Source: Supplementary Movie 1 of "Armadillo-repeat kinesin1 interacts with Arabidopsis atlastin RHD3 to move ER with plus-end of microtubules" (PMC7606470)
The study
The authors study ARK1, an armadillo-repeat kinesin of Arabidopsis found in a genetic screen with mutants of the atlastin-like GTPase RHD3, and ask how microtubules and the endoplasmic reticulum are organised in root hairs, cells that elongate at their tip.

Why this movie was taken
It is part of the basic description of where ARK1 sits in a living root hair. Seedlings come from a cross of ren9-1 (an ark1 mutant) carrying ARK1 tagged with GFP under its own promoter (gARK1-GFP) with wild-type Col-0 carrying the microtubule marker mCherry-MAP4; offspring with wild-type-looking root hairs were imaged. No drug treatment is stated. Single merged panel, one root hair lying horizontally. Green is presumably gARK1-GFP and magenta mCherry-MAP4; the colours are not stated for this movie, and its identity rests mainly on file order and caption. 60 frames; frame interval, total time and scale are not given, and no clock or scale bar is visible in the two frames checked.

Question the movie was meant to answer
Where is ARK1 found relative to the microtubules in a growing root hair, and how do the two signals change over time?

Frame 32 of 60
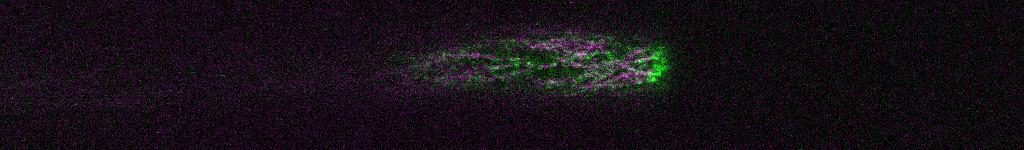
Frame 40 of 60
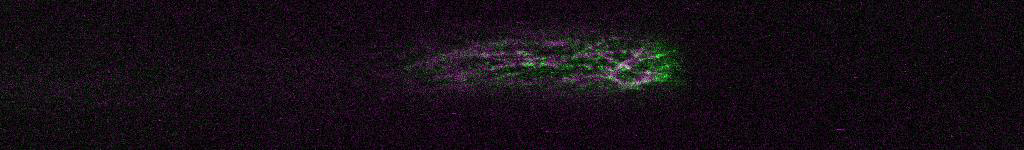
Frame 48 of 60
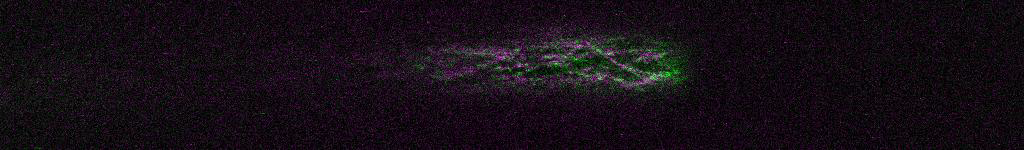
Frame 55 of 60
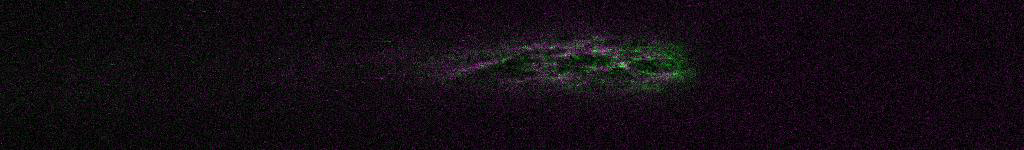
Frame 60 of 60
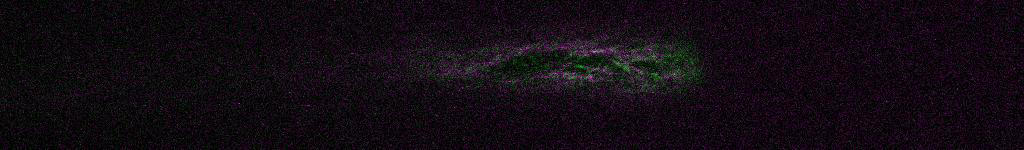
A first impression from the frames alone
Shank microtubule and ARK1 detail moves tipward several times faster than the dome, so ends must be stopped or removed at the apex. Seen: an ARK1 patch travels tipward at the front of MAP4 strands in frames 40-46. The notes report fine detail in both markers shifting tipward at three to four times the dome's pace through the movie, with no comparable rootward movement. Inference: if these are growing plus ends, the array is mostly plus-end-tipward and ends arrive at the apex faster than growth makes room for them. They must pause, slide, curl or undergo catastrophe in the zone where ARK1 is densest. Known from other work: ARK1 is linked to catastrophe. The movie may therefore show the arrival side of an apical length-control system whose removal side is too fast or too faint to resolve. Tipward sliding of whole bundles is the main alternative.

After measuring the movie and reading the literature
Microtubule detail outruns the growing root-hair tip
In the one root hair filmed, moving detail on microtubules and on the kinesin ARK1 travels toward the tip about three to four times faster than the tip advances, while most of the microtubule array stays still; how the moving ends stop or disappear near the tip was not seen.

A root hair elongates only at its dome. If its microtubules point tipward and grow faster than the dome advances, ends must keep stopping or disappearing near the apex. The first reader proposed that this movie shows the arrival side of that process.

What went against it comes first. The removal side was not seen: near the apex, dimming did not run rootward, though the test would catch only heavy shrinkage. Faster-than-dome motion was shown in none of three other movies; in Movie 6 ARK1 detail moves at about the dome's pace, and in Movies 12 and 13 the dome was not measured. The ARK1 patch named for frames 40-46 is weak: one faint fast streak in frames 38-48, while the strongest structure in that window is static.

The motion itself holds in this one hair. The dome advances 1.07 px per frame. Most of the lattice is stationary, which argues against drift. Once the steady pattern is removed, microtubule detail runs tipward at 3.5-4 px per frame and ARK1 at about 2.5-3 in the shank, and shuffling frame order abolishes this. The bias is tipward in 17 of 18 subregions for each marker and 8 of 8 time windows. By rough comparison with injected ends, a rootward minority is still possible.

What moves is less certain. At 45-120 px behind the dome, brightening outweighs dimming in 8 of 9 time blocks, as growing ends predict. At 120-200 px the two travel equally, as sliding segments or moving spots predict. Tipward growth is the best main explanation (about 65%), probably with another component. Stopping near the dome is a geometric inference. Slower ARK1 motion in the last 12 px is suggestive, but that zone carries the dome's own motion. Nothing here assigns the stopping to ARK1.

The paper holds most of the ingredients. It shows directional ARK1 tracks in rescued hairs, randomised in rhd3-1, at about 0.10 um/s, and cites hair growth of 0.015-0.02 um/s: a five- to sevenfold excess, used to discuss ER movement. Fig. 5 shows ARK1 at the tipward ends of microtubules. The authors told reviewers that an ARK1/MAP4 kymograph proved too difficult.

The nearest result I opened is Neurospora, where EB1 comets move mainly tipward at four times the hyphal growth rate. Left as new is one root hair measured in two markers over a stationary lattice. An ARK1-rich turnover zone remains a hypothesis for EB1 imaging and bleached lattice marks in ark1 and rescued hairs.

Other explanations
1. Sliding or transport of short segments or spots on a static background (about 20% as main cause). For: equal tipward brightening and dimming at 120-200 px, as in simulated sliding (58±8, 72±17). Against: excess brightening at 45-120 px (8 of 9 blocks). Wholesale sliding of the array is disfavoured by the stationary texture.
2. Treadmilling: could supply the tipward dimming alongside growth; alone it predicts no tipward brightening (0 against 47). About 5% as main cause.
3. Drift, focus change or refilling of the grazing plane as the hair elongates (about 8%). For: a hollow opens in frames 56-60 and signal fades. Against: stationary lattice, and the effect is present in all thirds.
4. Noise or method bias (under 2%): shuffled frames show no 3-4 px/frame peak; injected rootward ends reverse the sign.
5. For the stopping step: pausing, curling, catastrophe, or leaving the focal plane. None was resolved. Fast rootward loss was not found in the shank (25±7 tipward, 8 of 9 blocks) or the apical 45 px, with limited sensitivity.

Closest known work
Nearest: PMC3741187 (Neurospora MTB-3/EB1, opened by passages): EB1 comets move mainly toward the apex at 0.64 um/s, about fourfold faster than hyphal elongation (0.15 um/s), with some retrograde. Same relation in another tip-growing cell, with a better end marker. Left as new here: the ratio in one Arabidopsis root hair, in MAP4 and ARK1, over a stationary lattice.
PMC7606470 (source, opened): same protein and cell; directional ARK1 at 0.10 um/s and hair growth at 0.015-0.02 um/s; lacks the MAP4 motion and turnover argument.
PMC8177534 (Marchantia rhizoids, opened by passages): bundles converge at the tip where plus ends lie, EB1 comets in the dome; no speed ratio in the passages read.
PMC6216294 (fission yeast, abstract only): kinesins queue at plus ends and trigger catastrophe at cell ends.
PMC2031828 (opened by passages) reports fragmented, randomly oriented microtubules in the mutant; PMC3871054 (opened, searched words absent; abstract read) reports bundled endoplasmic microtubules. No plus-end speeds found in either.
Eng and Wasteneys 2014 was not found in the search; known only through the source and its review file.

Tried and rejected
Plain cross-correlation showed no fast motion (peaks at or below dome speed) because the stationary lattice dominates; the finding depends on temporal filtering. Lag-3 and lag-4 peaks are partly shaped by the filter. Tracking the brightest apical ARK1 patch jumped between patches and was discarded. Gain/loss spectra from two-frame differences separated little. My first reading of the gain-loss contrast pooled the shank; split by zone it holds only at 45-120 px, so growth was lowered from 75% to 65%. A search for faster-than-dome ARK1 in Movie 6 failed. The apical shrinkage control was too variable for a firm negative. Simulation amplitudes were not fitted, so mixing fractions are rough. No conversion to um/s: scale and interval are missing.

